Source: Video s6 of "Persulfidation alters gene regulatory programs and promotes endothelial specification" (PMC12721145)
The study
The authors ask how sulfide supply and protein persulfidation, a modification of cysteines, affect human induced pluripotent stem cells (iPSCs) and their early commitment. They add the rapid-releasing polysulfide donor Na2S3 to iPSCs or to cells directed to mesoderm.

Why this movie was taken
It belongs to live monitoring of proliferation and cell cycle. From file order, the cells should be mesodermal cells derived from iPSCs by CHIR99021 induction; the donor was added after 48 h of induction. Concentrations of 0-10 µmol/L were tested; which one, or solvent only, is shown here is not stated, nor is the iPSC line. Cells carry lentiviral FUCCI reporters: mCherry-hCdt1 (red, normally marks G1) and mAG-hGeminin (green, normally marks S/G2/M). Single panel, grey transmitted-light image with red and green overlay, IncuCyte. Images stated every 4 h; printed clock 0 to 2 days. Scale bar 400 µm; field 1.75 x 1.29 mm.

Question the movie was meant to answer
How do cell number and the red and green cell cycle signals behave over two days in this condition?

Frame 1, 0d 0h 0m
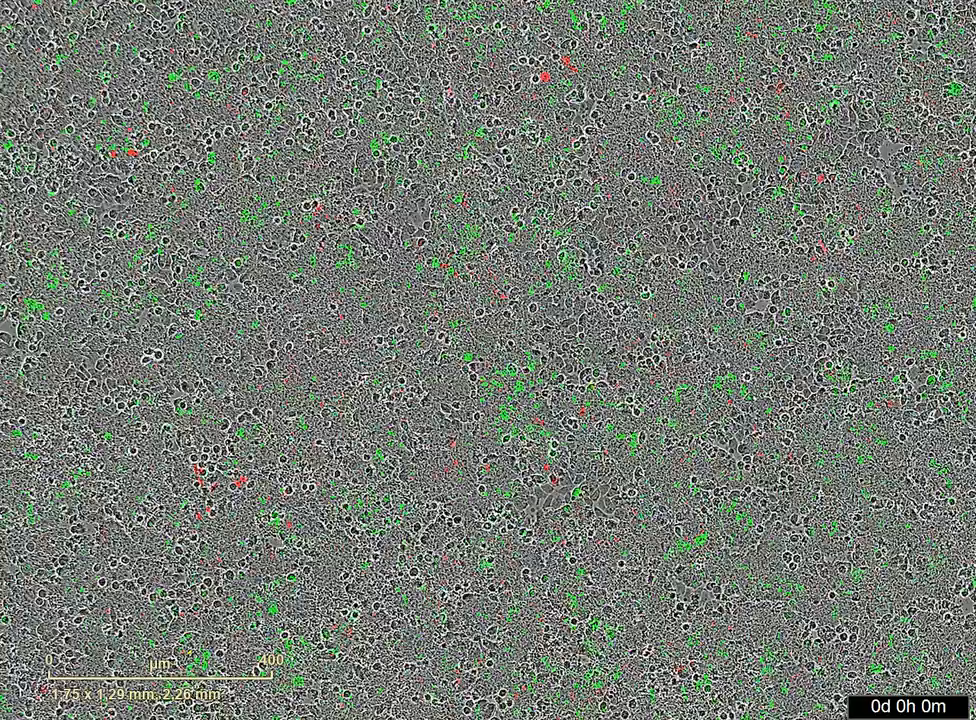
These should be human iPSCs that CHIR99021 has been pushing toward mesoderm for about 48 h, by inhibiting GSK3 and so stabilising β-catenin. Each reporter-expressing cell carries two degradable cell cycle probes. The hCdt1 fragment accumulates in G1 and is destroyed through SCF-Skp2 once S phase begins; the hGeminin fragment builds up through S, G2 and M until APC/C destroys it from late mitosis into G1. The experiment asks whether polysulfide from Na2S3, which can persulfidate protein cysteines, alters proliferation or this cycle; the dose here, if any, is unknown.

The cells already form a nearly confluent sheet with only small bare gaps, so there is little free surface left for expansion. hGeminin-positive patches clearly outnumber hCdt1-positive ones, which fits a population spending most of its time in S/G2/M. In other work, pluripotent cells have a short G1, and these early derivatives probably still do. Many cells carry neither signal clearly, probably through uneven transduction, silencing or weak expression, so the reporters sample only part of the population. Numerous rounded, refractile cells lie over or within the sheet; some may be in mitosis, but so many, mostly without hGeminin signal, suggests that others are loosely attached or dying. This frame alone cannot separate these.

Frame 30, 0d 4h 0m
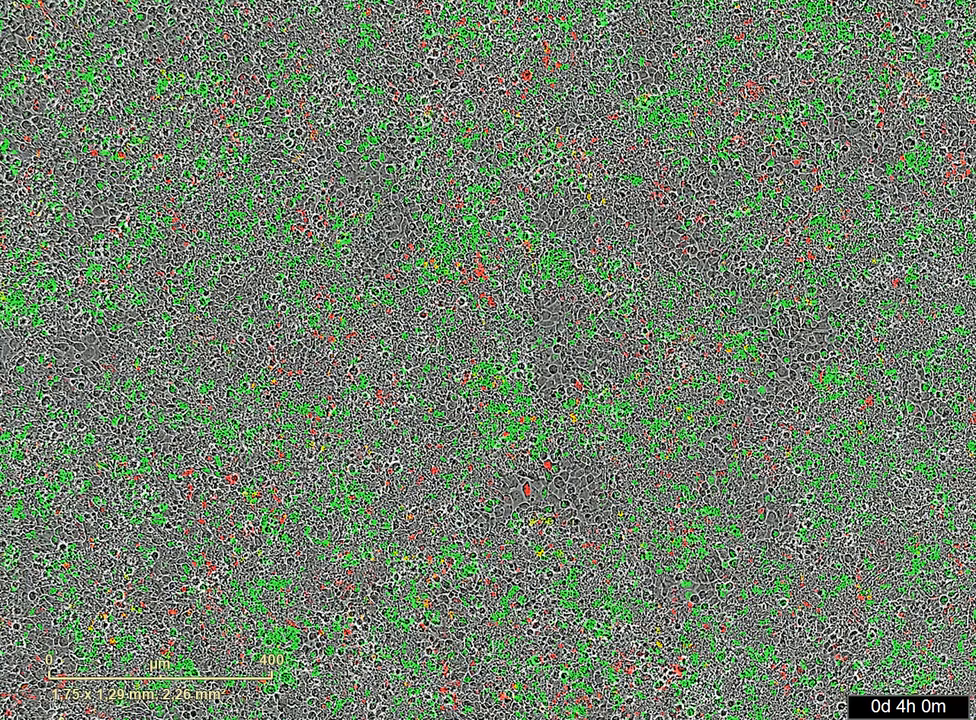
The sheet closes most of its remaining gaps, and reporter signal rises far too fast for growth alone. Human pluripotent cells typically need most of a day to divide, so four hours cannot multiply the labelled cells this much. hGeminin signal now spreads across much of the sheet, but hCdt1-positive cells also become more numerous. Because the two probes normally alternate, a simple shift from G1 into S/G2/M should not raise both. Cells probably regained reporter synthesis and fluorophore maturation after handling or cooling, though better focus or changed background could also lift weak signals above display threshold. Scattered double-positive spots fit cells at G1/S, or overlapping neighbours.

Fewer rounded, refractile cells stand out, and flat, bordered cells occupy former gaps, so cells have probably spread or reattached; loss of loose cells is also possible. I earlier blamed poor transduction or silencing for most dark cells; many were probably just below detection. No donor effect can be inferred without a control.

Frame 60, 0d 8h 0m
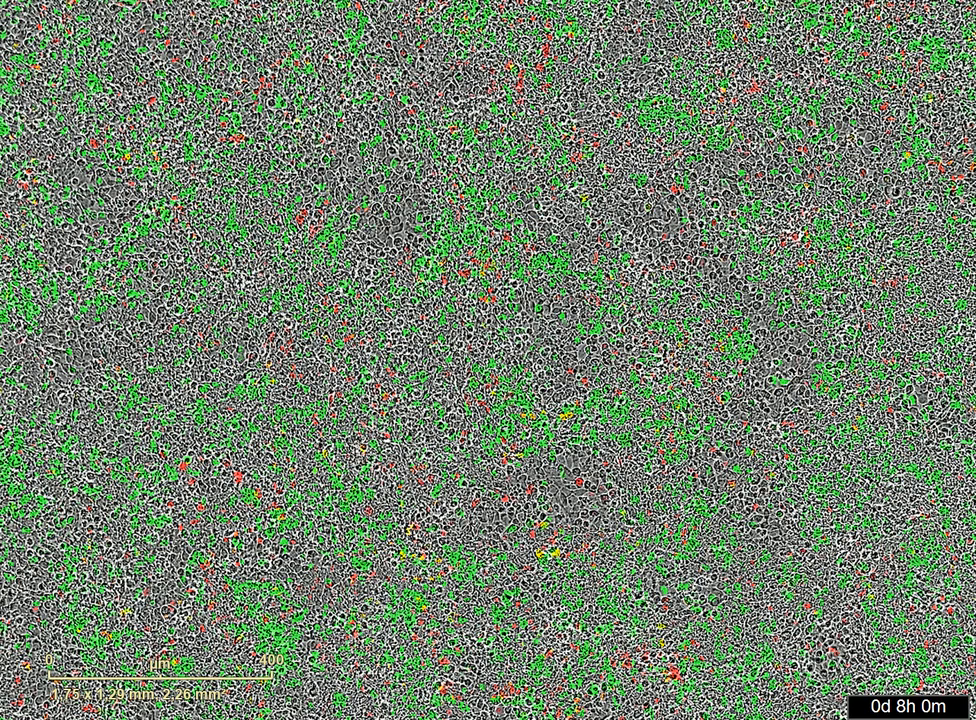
The mesodermal cells now gain hGeminin more slowly while they pack more tightly. The hGeminin-labelled area grows by about a fifth, whereas hCdt1 stays level, so the steep joint rise of the first four hours has mostly run its course. That is expected if it was mainly signal recovery, with the more slowly recovering cells still coming into view; some extra cells in S/G2/M would look the same. A nearly steady ratio does not mean an idle cycle: cells can keep entering S phase and dividing asynchronously without shifting the balance, and at four-hour spacing most individual divisions go unseen.

The flatter, open areas shrink as compact, bordered cells fill them, probably through both division and crowding by neighbours. hGeminin-rich patches stay in much the same places, with dark cells between them, so related cells probably inherit similar reporter expression. This restores uneven transduction or silencing, which I played down at 4 h, as a likely reason for many dark cells. No widespread detachment or G1 accumulation is visible.

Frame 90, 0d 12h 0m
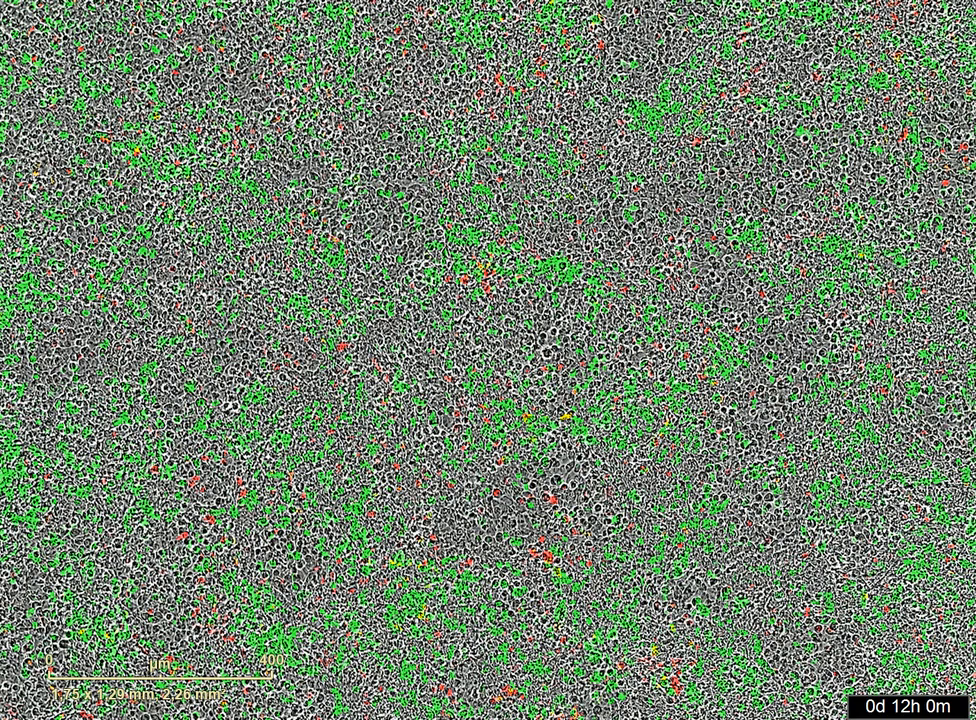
The mesodermal cells complete the sheet mainly by becoming smaller and more compact. Flat, spread cells that still occupied open areas at 8 h have mostly given way to closely set, round-outlined cells. Division probably supplies much of this crowding, with neighbours moving in and cells drawing up taller, but individual divisions cannot be followed at this interval. So many cells share the rounded outline that most are unlikely to be in mitosis; crowding or weaker attachment to the substrate would fit better.

The two probes now part company. hGeminin holds at its highest level so far, while the hCdt1-labelled area falls by about a third and double-positive spots also become fewer. Crowding has therefore produced no G1 build-up; if anything, a larger share of labelled cells is in S/G2/M, as a short G1 would give. Cells may be passing through G1 too quickly for hCdt1 to reach detection, or the weaker hCdt1 reporter may be lost first. In the companion mesodermal movie hCdt1 rises over this same interval, so an imaging change common to both cultures is an unlikely cause.

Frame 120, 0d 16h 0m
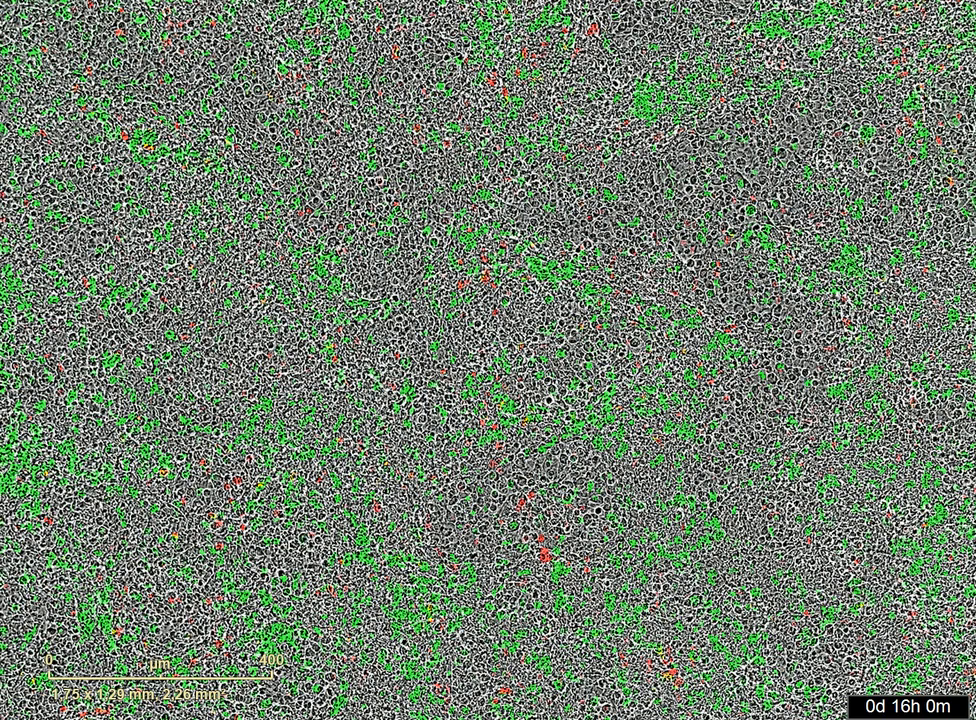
The mesodermal sheet stays confluent while hGeminin begins to fall and hCdt1 continues to. The hGeminin-labelled area drops by about a fifth across most of the sheet and hCdt1 by more than a third, although hGeminin still predominates strongly. Cells held in G1 should lose hGeminin and gain hCdt1, so loss of both argues against simple G1 accumulation. Newly divided cells can be dark for both probes, but that phase is normally brief. More probably, weaker expressers are slipping below detection, through lentiviral silencing during differentiation or lower synthesis in a crowded layer; defocus could add to this. The densest hGeminin clusters persist in place, as expected if strong-expressing clones stay detectable longest.

Packing is not yet even: clear-bordered, broader cells still lie between tightly packed areas, especially where hGeminin is sparse. No gaps open, so widespread cell loss is unlikely to explain the fading.

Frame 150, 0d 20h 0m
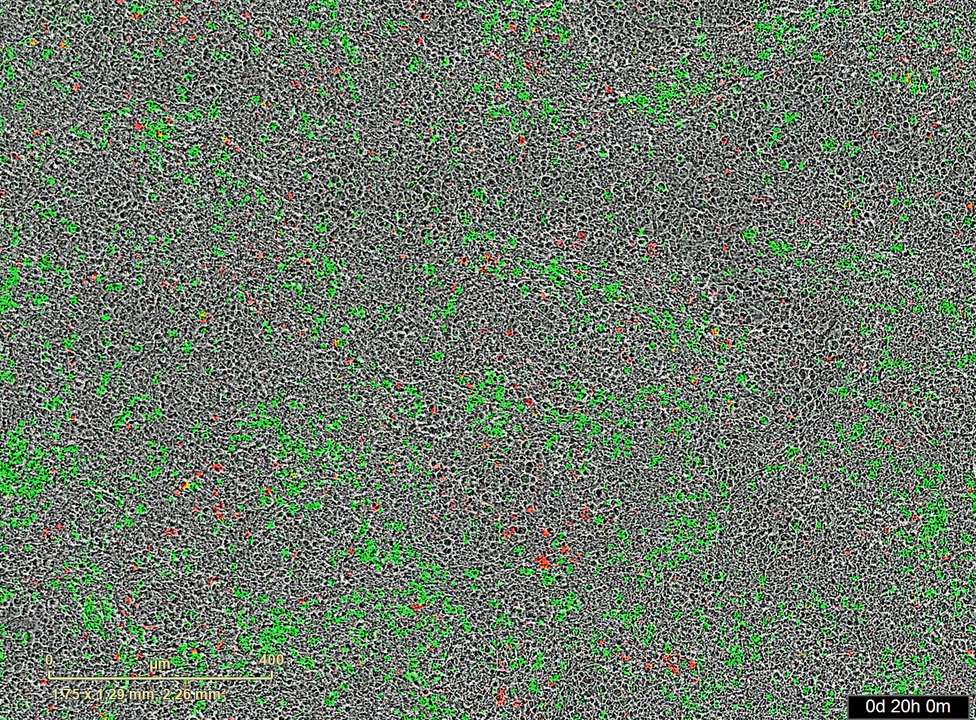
The mesodermal cells keep losing hGeminin signal, but hCdt1 no longer falls with it. hGeminin-positive cells thin out mainly where they were scattered, while dense clusters persist in nearly the same places. hCdt1-positive cells stay sparse and about as numerous as at 16 h, so the paired decline I described then does not continue, and my argument against a G1 shift is weaker. Some cells may be spending longer in G1, as often happens when pluripotent cells differentiate or crowd. Yet hCdt1 does not rise enough to replace the lost hGeminin signal, so reporter silencing or weak expression probably still contributes; the two probes need not fade equally.

The sheet remains closed and its outlines become finer, with fewer broad, clear-bordered cells. Continued division and crowding would explain this, although a thickening layer also shifts focus and could hide weak nuclei. hGeminin still predominates, so a general cycle arrest is not evident.

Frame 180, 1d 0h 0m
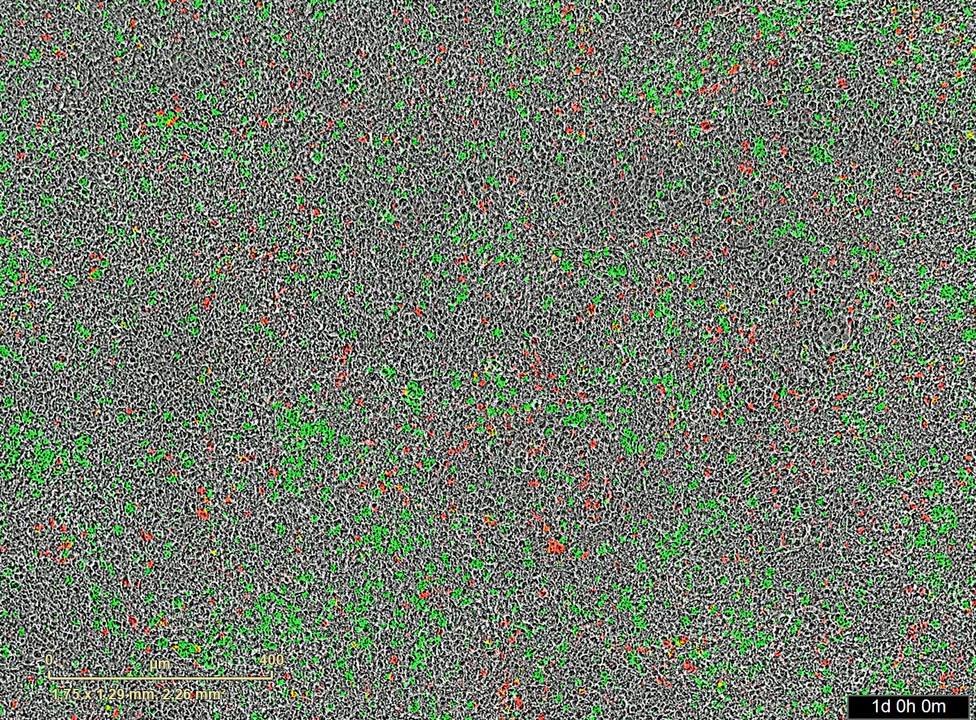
The mesodermal population suddenly shows much more hCdt1, while hGeminin hardly changes. The hCdt1-labelled area more than doubles in four hours, double-positive spots roughly triple, and hGeminin is lower by only a few per cent, with its clusters somewhat looser. This is therefore not a clear exchange of S/G2/M cells for G1 cells. A lengthening G1 would let hCdt1 build up and its mCherry mature, and in other work human embryonic stem cells pushed toward mesoderm with BMP4 show G1 lengthening by 48 h (PMC5720591). But true G1 cells should lack hGeminin, so the parallel gain in double-positive spots points also to better detection of weak hCdt1, or to overlapping neighbours. The same hCdt1 step comes at this clock time in all three companion movies, including two of sparser cultures, together with a shift of the field. A shared cause, such as plate handling, fresh medium or an imaging change, is likely to contribute, and a donor effect cannot be read from it.

hGeminin-positive cells remain the larger labelled group, so many cells are still cycling. The sheet stays closed and its cell outlines become finer and more uniform, consistent with continued division and packing.

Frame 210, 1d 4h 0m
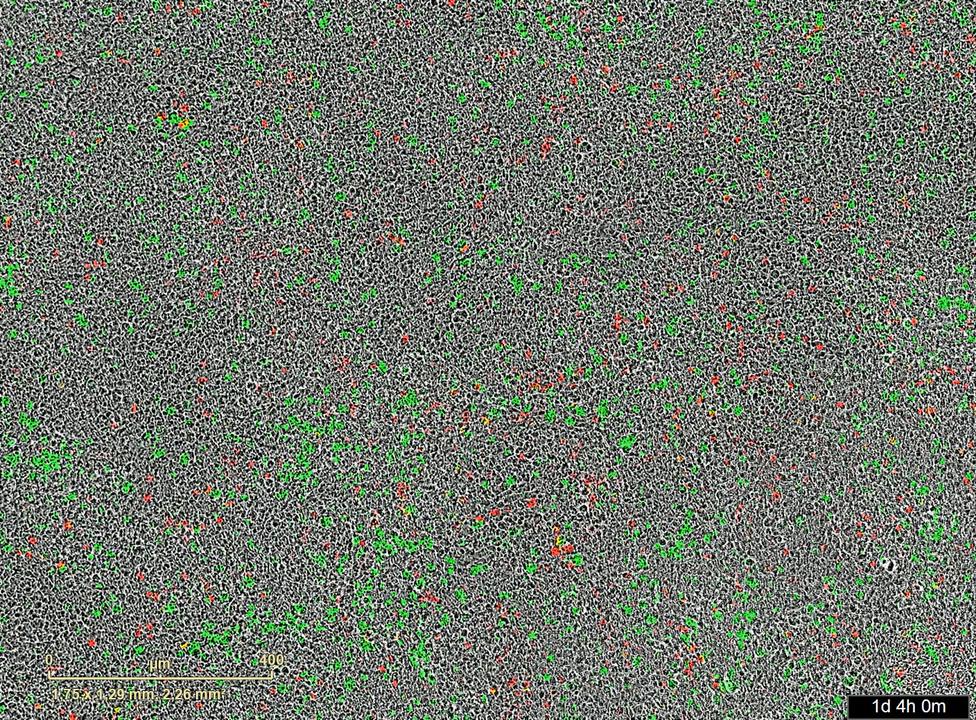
The mesodermal cells lose about a third of their hGeminin signal in four hours, and hCdt1 does not rise to replace it. hGeminin-positive cells become sparser across most of the sheet, and many clusters break into smaller groups. hCdt1 gives back part of its recent gain, falling by about a fifth. Because hGeminin falls faster, the balance still moves toward hCdt1, and a longer G1 remains possible. Yet cells leaving S/G2/M for G1 should appear as new hCdt1-positive cells, and these are not seen. Probably fewer cells are in S/G2/M while reporter output also falls, through silencing or less synthesis in crowded cells; a shifted focal plane could dim both probes too. In the companion mesodermal movie hGeminin falls by only about a tenth and hCdt1 stays level, so the larger loss here is not simply common to both cultures.

The remaining broader, round-outlined cells give way to a fine, even mesh without gaps, as expected if division and crowding keep reducing the area each cell occupies. Detachment is therefore an unlikely cause of the lost signal. Persistent hGeminin-positive cells suggest that part of the population is still cycling.

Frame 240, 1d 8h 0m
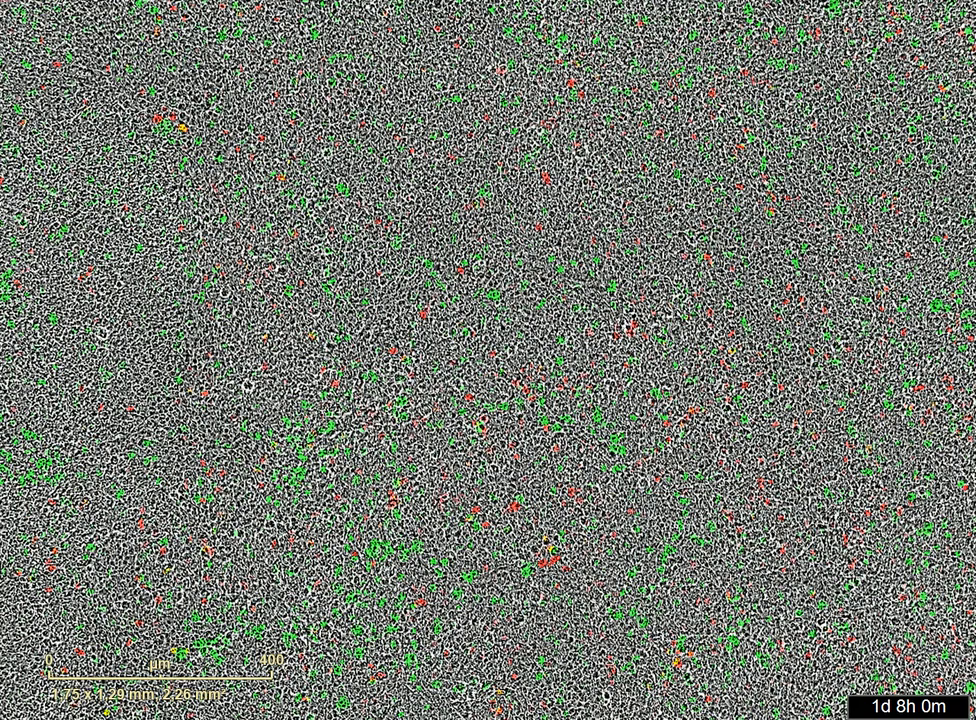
The mesodermal cells lose about a quarter of each probe's signal, so this step looks less like a cycle shift than a shared fall in detectable reporter. hGeminin-positive cells thin again and several clusters loosen, while hCdt1-positive cells become sparser in proportion. Their balance barely moves, whereas a further lengthening of G1 should have favoured hCdt1. Crowded cells probably make less of both probes, or the lentiviral reporters are being silenced; nuclei lying out of focus in a thickening layer could add to this. The companion mesodermal movie keeps its hGeminin over the same four hours, so the loss here belongs to this culture or this field, not to the reporter system in general. G1 lengthening remains possible but gains no support here.

Surviving hGeminin groups keep nearly the same places, so neighbouring cells probably remain together and some are still cycling. The sheet stays closed, but its mesh is now so fine that single cell outlines are hard to trust. I earlier read that refinement mainly as division and crowding; overlapping cells or changed focus could produce part of it.

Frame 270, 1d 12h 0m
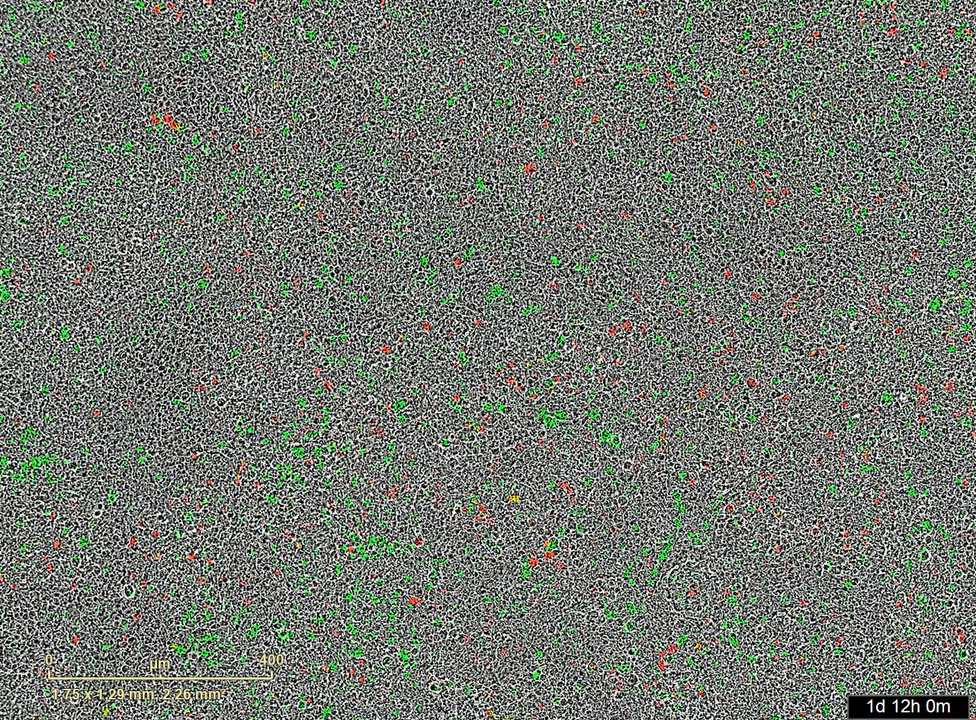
The mesodermal cells keep losing detectable reporter, only slightly more slowly than before. Both labelled areas fall by about a fifth, in proportion, so the balance again gives no fresh support for a lengthening G1. A few hGeminin groups nevertheless look as compact or stronger than at 1 d 8 h, which argues against uniform silencing and fits related, strongly expressing cells still passing through S/G2/M.

The cells that stay labelled are becoming more stable. About 36% of hCdt1-positive spots at 1 d 8 h have an hCdt1-positive spot within a cell's width four hours later, against about 5% expected by chance and less than a quarter over the preceding steps; hGeminin behaves similarly. Cells may be moving less in the packed layer, staying longer in one phase, or both.

The sheet remains confluent, with small round outlines within the fine mesh and a few isolated larger rounded cells. At least one of these carries hGeminin and could be in mitosis; others could be squeezed out by crowding or dying. They are too few to indicate widespread loss, and a small focus shift may have revealed some of them.

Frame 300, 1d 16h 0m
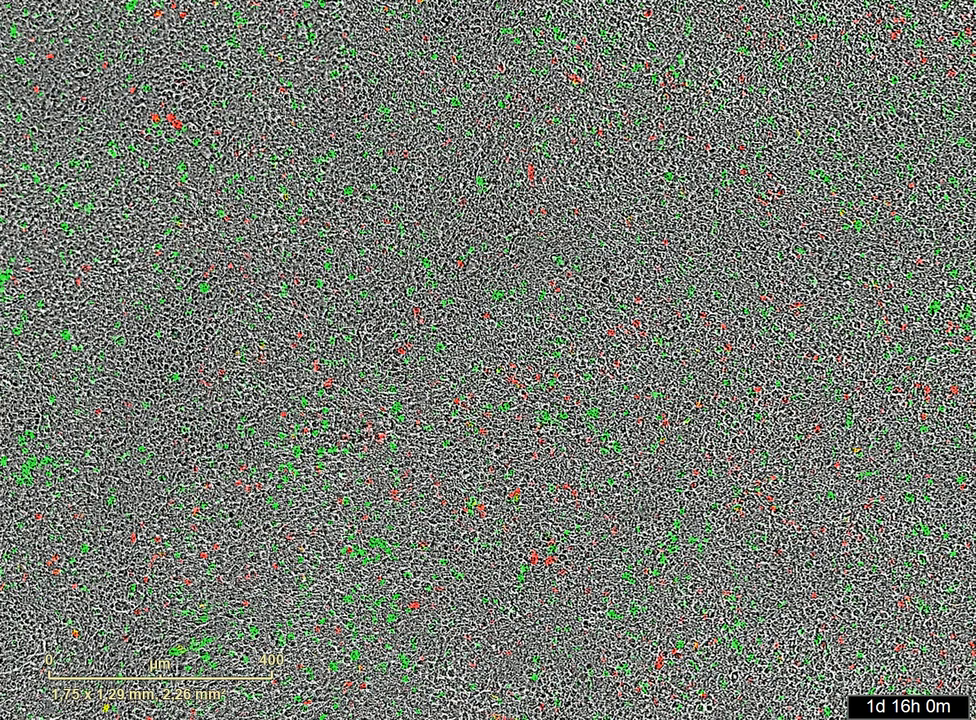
The mesodermal cells hold their cycle balance over this interval, and the long loss of reporter signal appears to have stopped. Labelled cells of both kinds are about as numerous as at 1 d 12 h, with hCdt1 perhaps slightly up, and many hGeminin spots are more compact. Ongoing silencing should have kept removing weak expressers, so reporter output may have reached a lower plateau; a small focus change could also sharpen the spots.

Several hCdt1-positive spots, including a tight group of neighbours, remain almost in place and at least as strong four hours later. If these are the same cells, they have stayed in G1 for hours, which would fit a longer G1 in part of the population, though replacement by neighbouring siblings cannot be excluded. Persistent hGeminin spots are equally expected, because S/G2/M lasts many hours.

The sheet stays closed, and most of the larger rounded cells seen earlier no longer stand out. They were therefore transient or are now out of focus, and give no sign of mounting cell death.

